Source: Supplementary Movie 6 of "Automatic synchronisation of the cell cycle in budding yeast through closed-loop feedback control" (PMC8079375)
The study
The authors grow engineered budding yeast (S. cerevisiae) in a microfluidic chamber that holds a monolayer. A computer estimates each cell's cycle phase from microscope images and switches the medium, aiming to make cells cycle together.

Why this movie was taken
It tests a "reference oscillator" feedback controller on the cycling strain, which lacks the G1 cyclin Cln3 and carries an extra CLN2 gene switched on when methionine is removed. These cells can cycle with or without methionine. Top left: phase contrast. Top right: fluorescent reporter, shown green-cyan, presumably Cdc10-YFP, a septin marking the budded phase (S-G2-M); the panel does not name it. Plots below: mean fluorescence, budding index (B.I., percentage of budded cells) and medium input (-MET without methionine, +MET with it). Images every 2 min; time axis 0-1000 min. The first 100 min are calibration; control then runs for 600 min, after which cells stay in -MET. Glucose, 30 °C. No scale bar.

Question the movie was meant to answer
How do reporter fluorescence and budding across the population behave before, during and after computer control of the medium?

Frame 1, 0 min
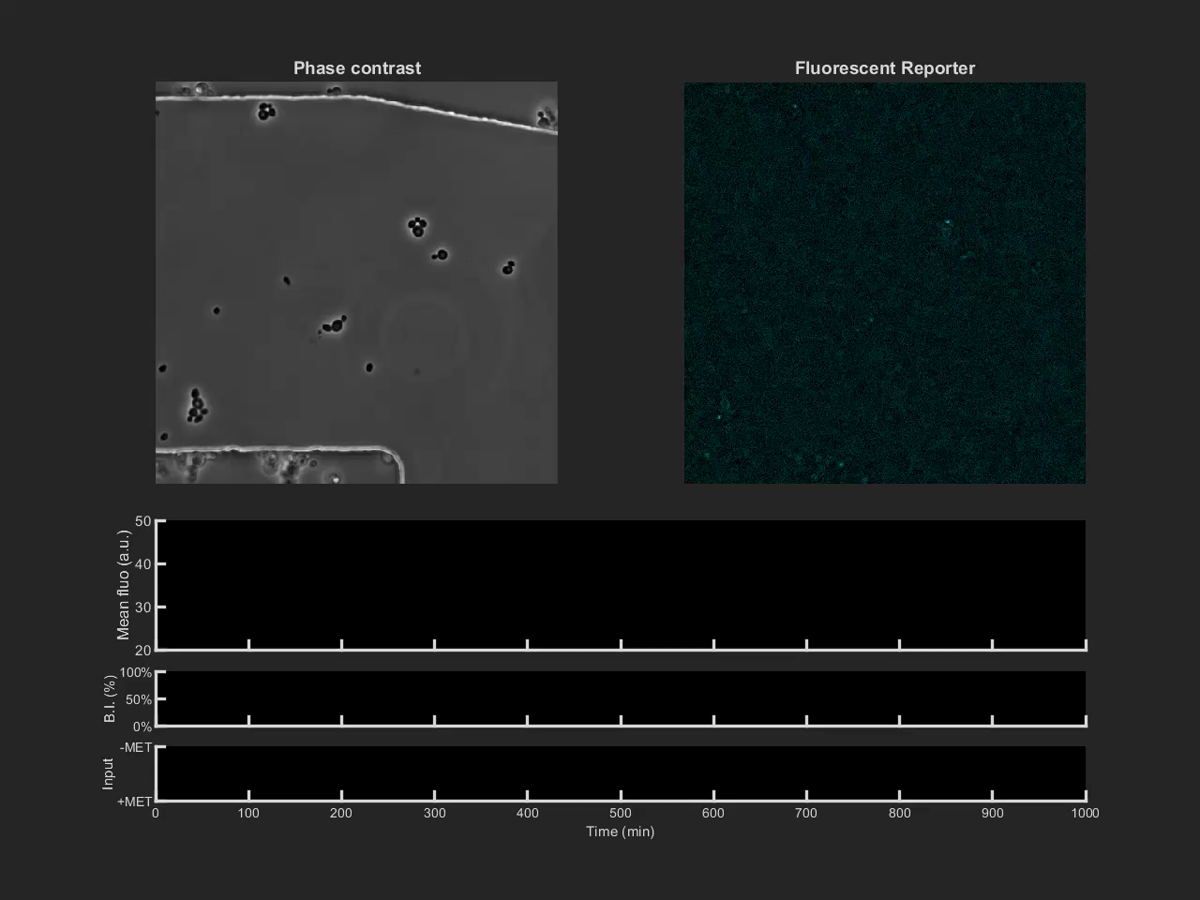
These budding yeast decide once per cycle, late in G1, whether to bud and replicate DNA. Normally Cln3-Cdk1 begins that commitment by relieving Whi5's inhibition of SBF, which switches on CLN1 and CLN2, and Cln2 then reinforces its own expression. This strain has no Cln3, so it probably starts more slowly, at a larger size, using its remaining G1 cyclins. The extra CLN2, expressed when methionine is withdrawn, gives the computer a way to hasten Start. Because the cells also cycle with methionine, a medium switch can shift their phase but does not simply stop or release them, as it would in a strain dependent on the inducible cyclin. The experiment asks whether well-timed pulses can pull many independent clocks together, and whether they drift apart afterwards.

Now the founders are few and scattered through a mostly empty chamber. Lone, apparently unbudded cells sit among mother-bud pairs and small clusters, so the population looks asynchronous, although attached cells need not still be undivided. The reporter shows only a few faint specks near cells; if it is Cdc10-YFP, these could be septin rings at bud necks, but most cells are barely above background. The plots are still empty, so neither phase nor medium can be read yet.

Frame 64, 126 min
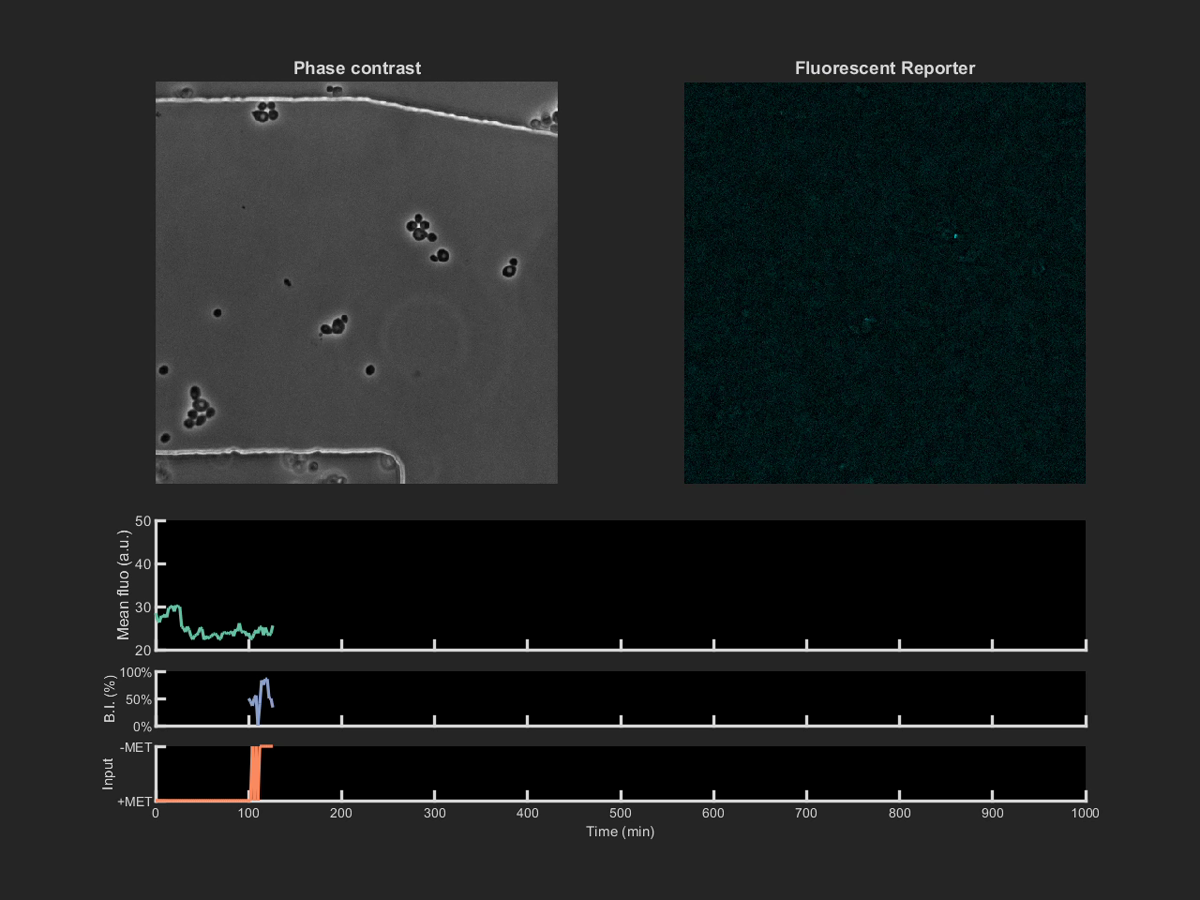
Through calibration the cells grow slowly in methionine, with the extra CLN2 presumably repressed. Their total area rises by only about 40% in 100 minutes, a doubling time near 190 min. Several lone cells swell slightly yet stay unbudded, which fits a long G1 without Cln3, when cells must grow larger before Start; recovery from loading could also slow them. One large cell in the central cluster does pass Start on its own cyclins: its bud emerges near 86 min, before any withdrawal, with a reporter punctum at the neck.

Control has now begun: the medium flickers between states just after 100 min, then stays without methionine from about 112 min. That should induce CLN2 and push cells late in G1 toward Start, but the response is still too young to judge. The budding index jumps from about 50% to near zero, above 80%, then below 40% within 25 min. Cells cannot bud and divide that fast, so this is mostly estimation noise from few cells. Background dimming could explain the early fall in mean reporter, but puncta on two clusters also fade within the first hour, so a few cells probably finished dividing and dismantled septin rings.

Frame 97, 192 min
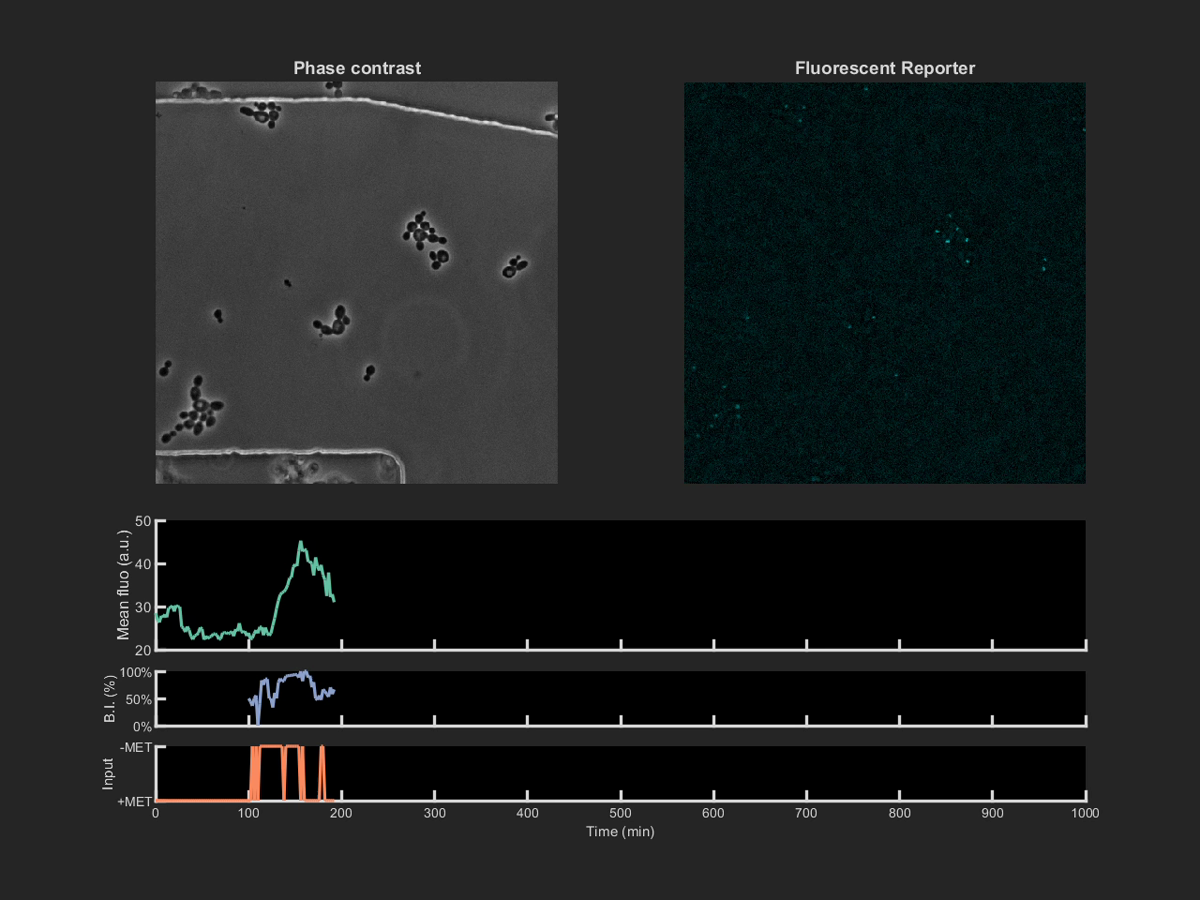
The cells have passed Start in a loosely coordinated wave. Nearly all buds emerge between about 132 and 168 min, including on lone cells that had stayed round through calibration, so those were waiting in G1; one tiny, unchanging body never buds and may be dead. Mean reporter nearly doubles from about 124 to 157 min while the budding index nears 100%, and puncta at bud necks fit Cdc10 rings. Induced Cln2-Cdk1 probably helped, by triggering polarised growth and septin assembly. But the reporter starts rising only 12 min after sustained withdrawal, sooner than the roughly 17 min lag measured for the MET3 promoter (PMC2194624), unless the brief pulses from 102 min counted. In the paper's companion movie, founders kept in methionine also begin budding at about 118-150 min, so shared recovery from loading could have produced much of this wave.

Near the peak the controller restores methionine, apart from a brief pulse around 180 min. This should repress the extra CLN2 but not reverse budding, because committed cells continue on their own cyclins, and buds keep enlarging. Reporter signal then falls to about 31 and the index to roughly 50-65%. Some cells are probably dividing and dismantling their rings, but many puncta and buds remain, so the wave is partial; enlarging cell area could also dilute the mean.

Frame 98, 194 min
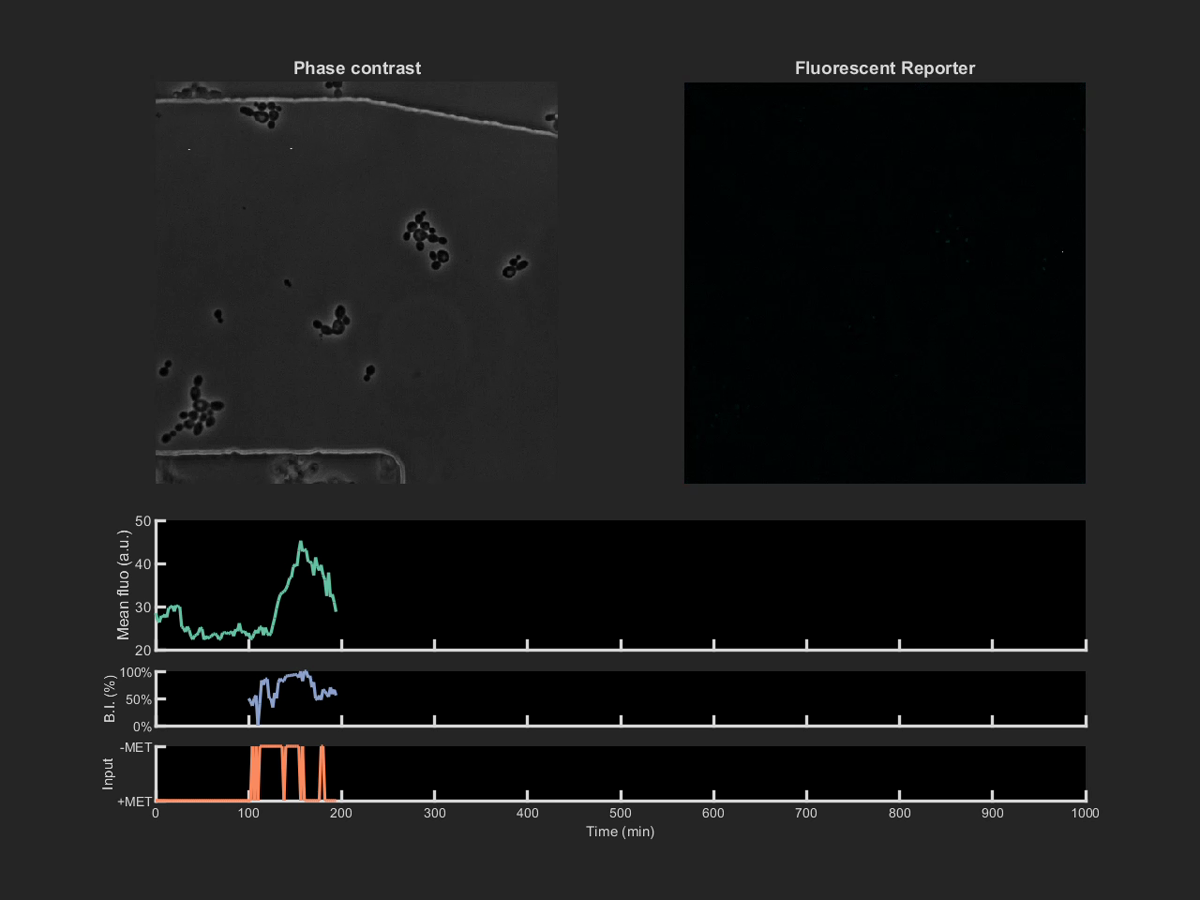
The cells did not visibly change state in these two minutes: every cluster keeps the same cells, buds and arrangement, as expected when a bud takes tens of minutes to grow. The reporter image goes almost dark, but the phase image dims with it and isolated bright pixels appear in both, so this is probably display rescaling. It does not mean the septin rings were dismantled all at once, and faint puncta remain at the central cluster.

The measured mean does continue its gradual decline, from about 31 to 29, while the budding index stays near 60%. That fits a population slowly leaving the budded phase, with some cells probably finishing division and others still carrying buds, although a single step this small is within the trace's jitter. Methionine remains present, so the extra CLN2 should stay repressed, and newly divided cells would have to reach Start on their remaining G1 cyclins or wait for the next pulse.

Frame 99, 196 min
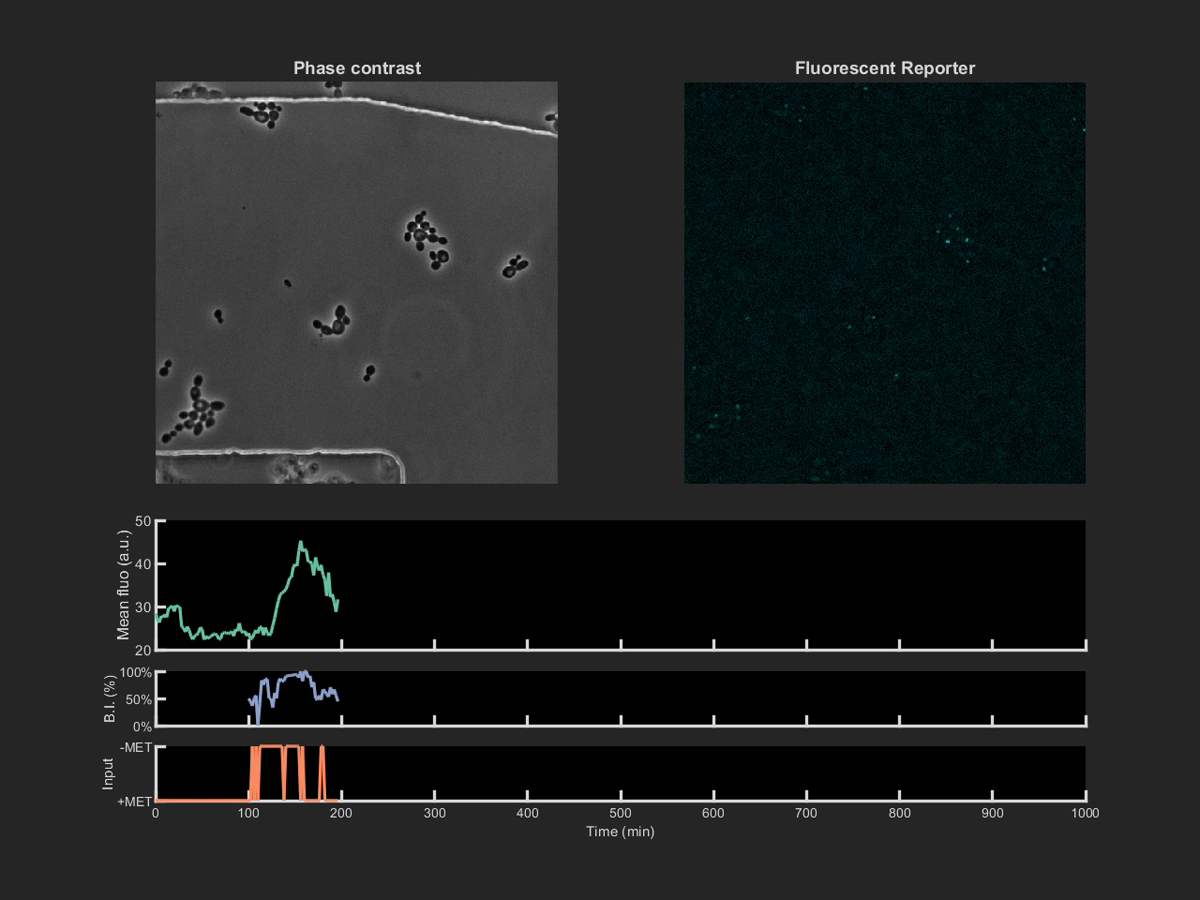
The cells again hold their state: every cluster keeps the same cells and attached buds. With the display back to its usual range, reporter puncta reappear in the central cluster, the small group beside it, the lower cluster and some isolated pairs. This confirms that the darkening at 194 min was a display effect. If the reporter is Cdc10-YFP, septin rings persist in many cells, which therefore probably have not finished division, about 40 min after the reporter peak.

The mean reporter signal edges back from about 29 to 31 while the budding index slips from about 60% to just under 50%. Since both should follow the budded phase, opposite moves within two minutes are best read as measurement jitter, with a cell or two reclassified in a small population. The population is probably mixed, part still budded and part back in G1. Methionine stays on, so the extra CLN2 should remain repressed and give those G1 cells no added push toward Start.

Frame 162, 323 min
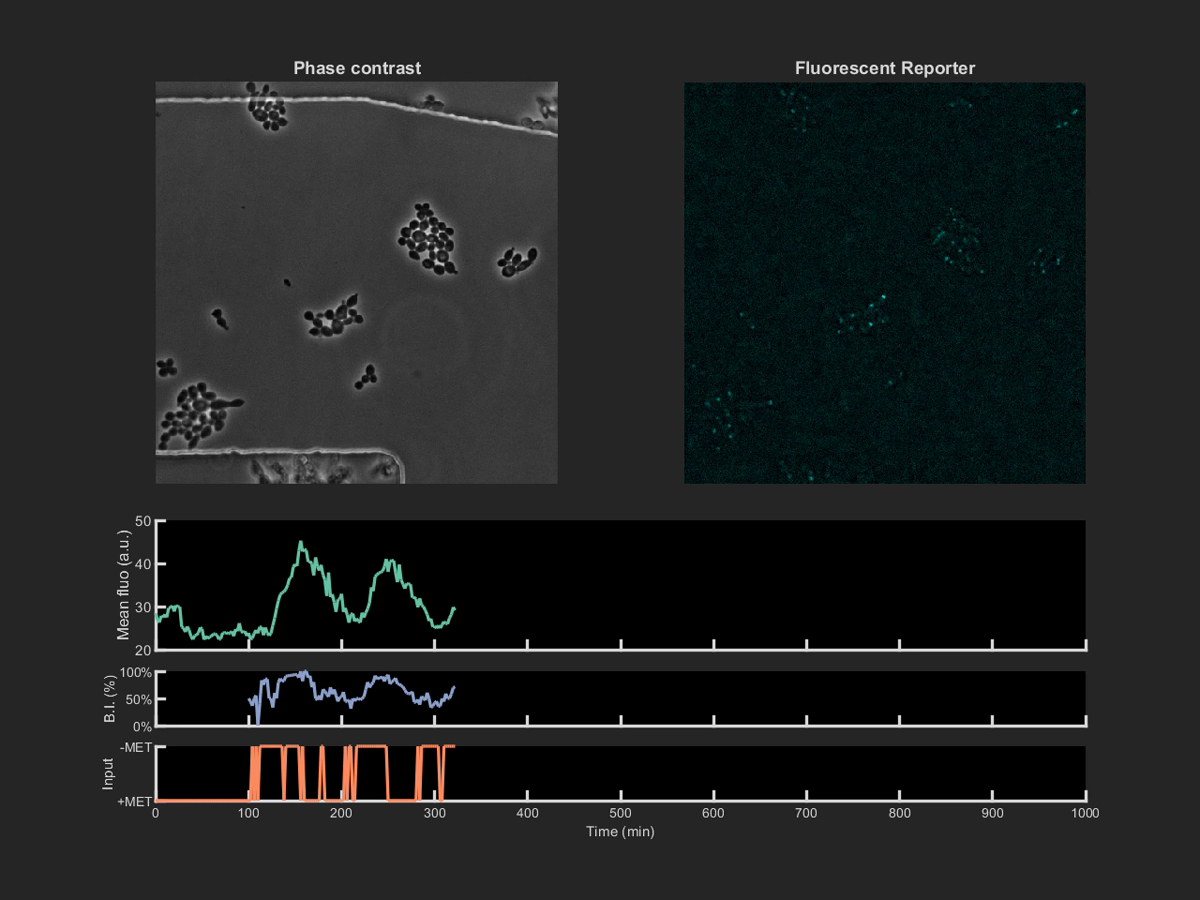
The population completes a second budding wave and starts a third, so most cells now seem to pass Start in step with the medium. Sustained methionine withdrawal from about 216 min precedes a rise in mean reporter from 27 to 41 and in budding index from below 50% to about 90% near 250 min. Both then fall, to about 25 and under 40% by 300 min, as cells probably divide and dismantle their septin rings. Peaks lie roughly 95 min apart.

The next withdrawal, from about 284 min and briefly interrupted near 306, takes more than 20 min to raise either signal. The MET3 promoter's lag of about 17 min (PMC2194624) would explain most of that, and cells still budded could not respond until they divided. The second rise came within about 10 min of its withdrawal, so its earliest buds were probably due already or answered brief pulses from 203 min. Puncta are now reappearing in several clusters.

The clusters have grown substantially, confirming real proliferation. Some buds are pointed, and one lineage in the lower cluster, pointed since about 228 min, has become a long projection. G1 cyclin-CDK starts polar bud growth, which continues if mitosis is delayed (PMC2291192), so excess Cln2 or a G2/M delay could explain it. The index never nears zero at the troughs, so synchrony remains partial, and an intrinsic rhythm could contribute.

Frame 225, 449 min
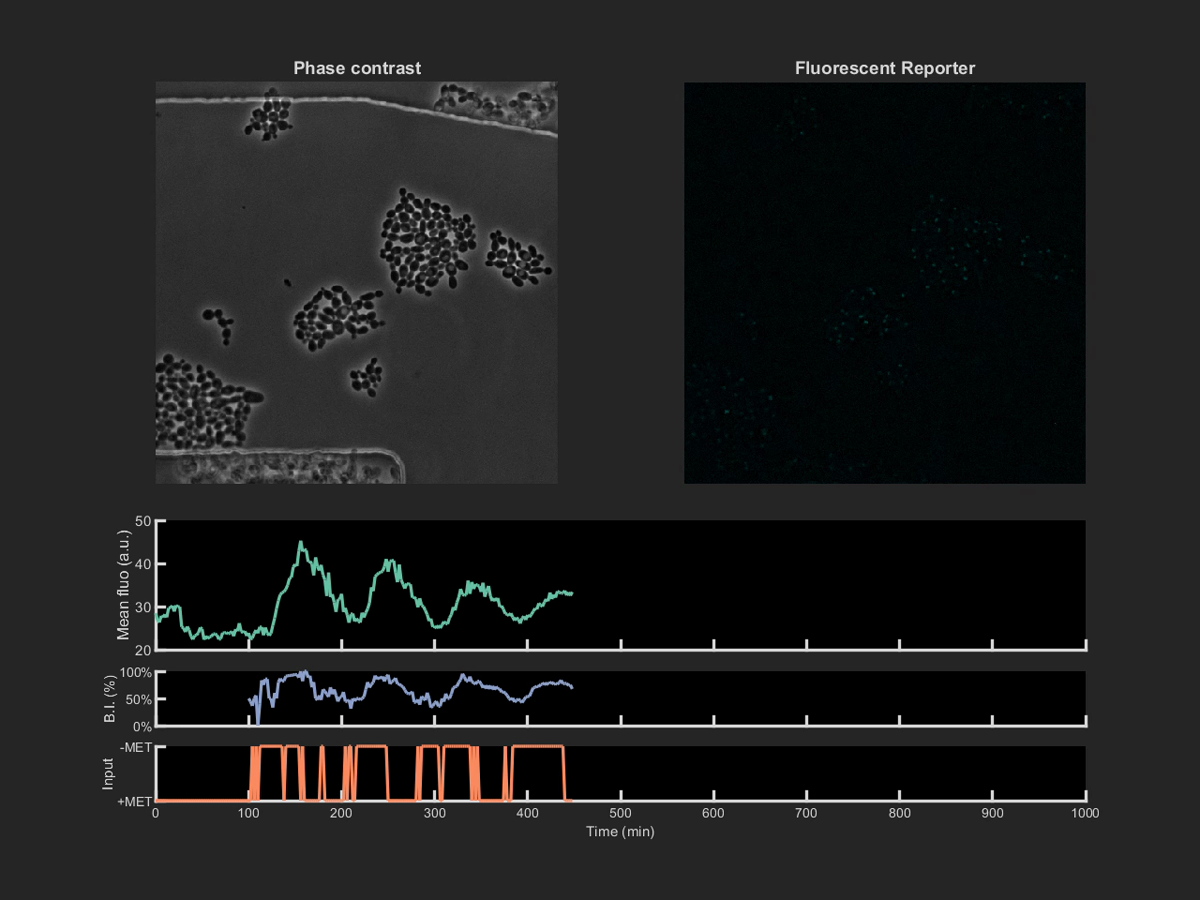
The population completes its third budding wave and reaches the top of a fourth, still near a 95 min rhythm, but fewer cells may be moving together. Reporter peaks shrink from about 41 to 36 and then 33, and the latest reporter rise is slower. The budding index reaches about 95% near 330 min, falls to 45% near 390, then forms a broad plateau at about 80%. Daughters are probably drifting behind their mothers, because smaller newborn cells spend longer in G1. Septin puncta per cell area do not shrink across these waves, so bleaching or dilution may account for part of the lower reporter peaks. Averaging over more cells also smooths both traces.

Methionine withdrawal from about 384 to 439 min, longer than the roughly 30 min pulse before it, probably induces Cln2 as cells reach Start at staggered times. The index now dips to just over 70%, within the plateau's jitter and too soon after methionine's return to be its effect. Clusters have roughly doubled, with blunter buds and few long ones, so proliferation is healthy. The dim reporter image is again a display effect: the mean holds at 33.

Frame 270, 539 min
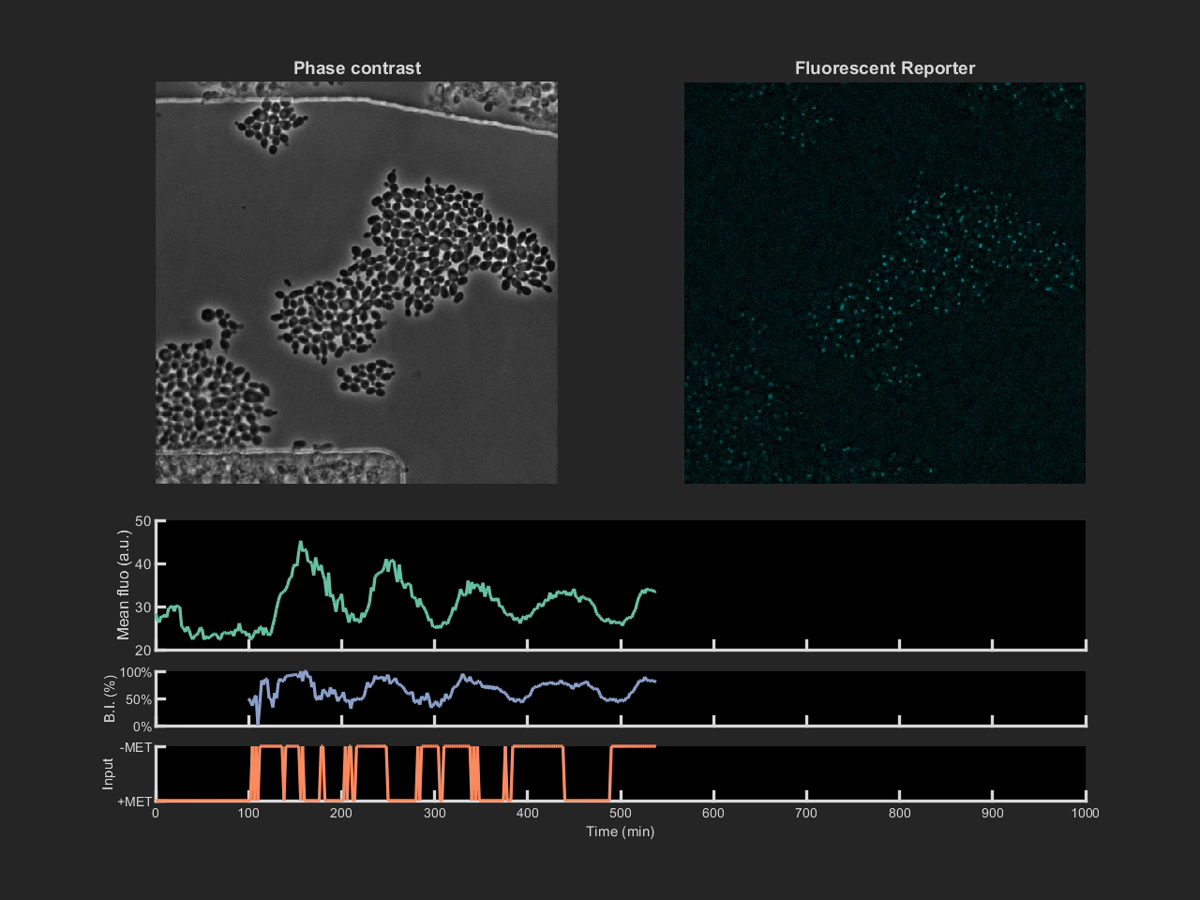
The population completes its fourth budding wave and has just crested a fifth, which is sharper, so synchrony is no longer fading. Through 50 minutes of unbroken methionine, mean reporter falls from about 33 to 26 and the budding index to about 45% near 495 min, probably as cells divide and dismantle their septin rings. With the extra CLN2 repressed, newborn daughters probably lingered in G1 and caught up in size with their mothers.

Withdrawal at about 489 min then finds many cells unbudded. About 15 minutes later both signals climb, and within another 25 minutes reporter reaches 34 and the index nearly 90%, while puncta become dense across the clusters. Reporter took nearly twice as long to climb in the previous wave, so more cells probably passed Start together on induced Cln2. The first to bud did so about as soon as the roughly 17 min promoter lag allows (PMC2194624), so their own cyclins may have sufficed.

The index has already slipped from its 526 min peak to just over 80% while methionine is still absent, so cells are beginning to divide on their own schedule. Peaks remain roughly 90-100 min apart. Growth has merged three clusters into one sheet.

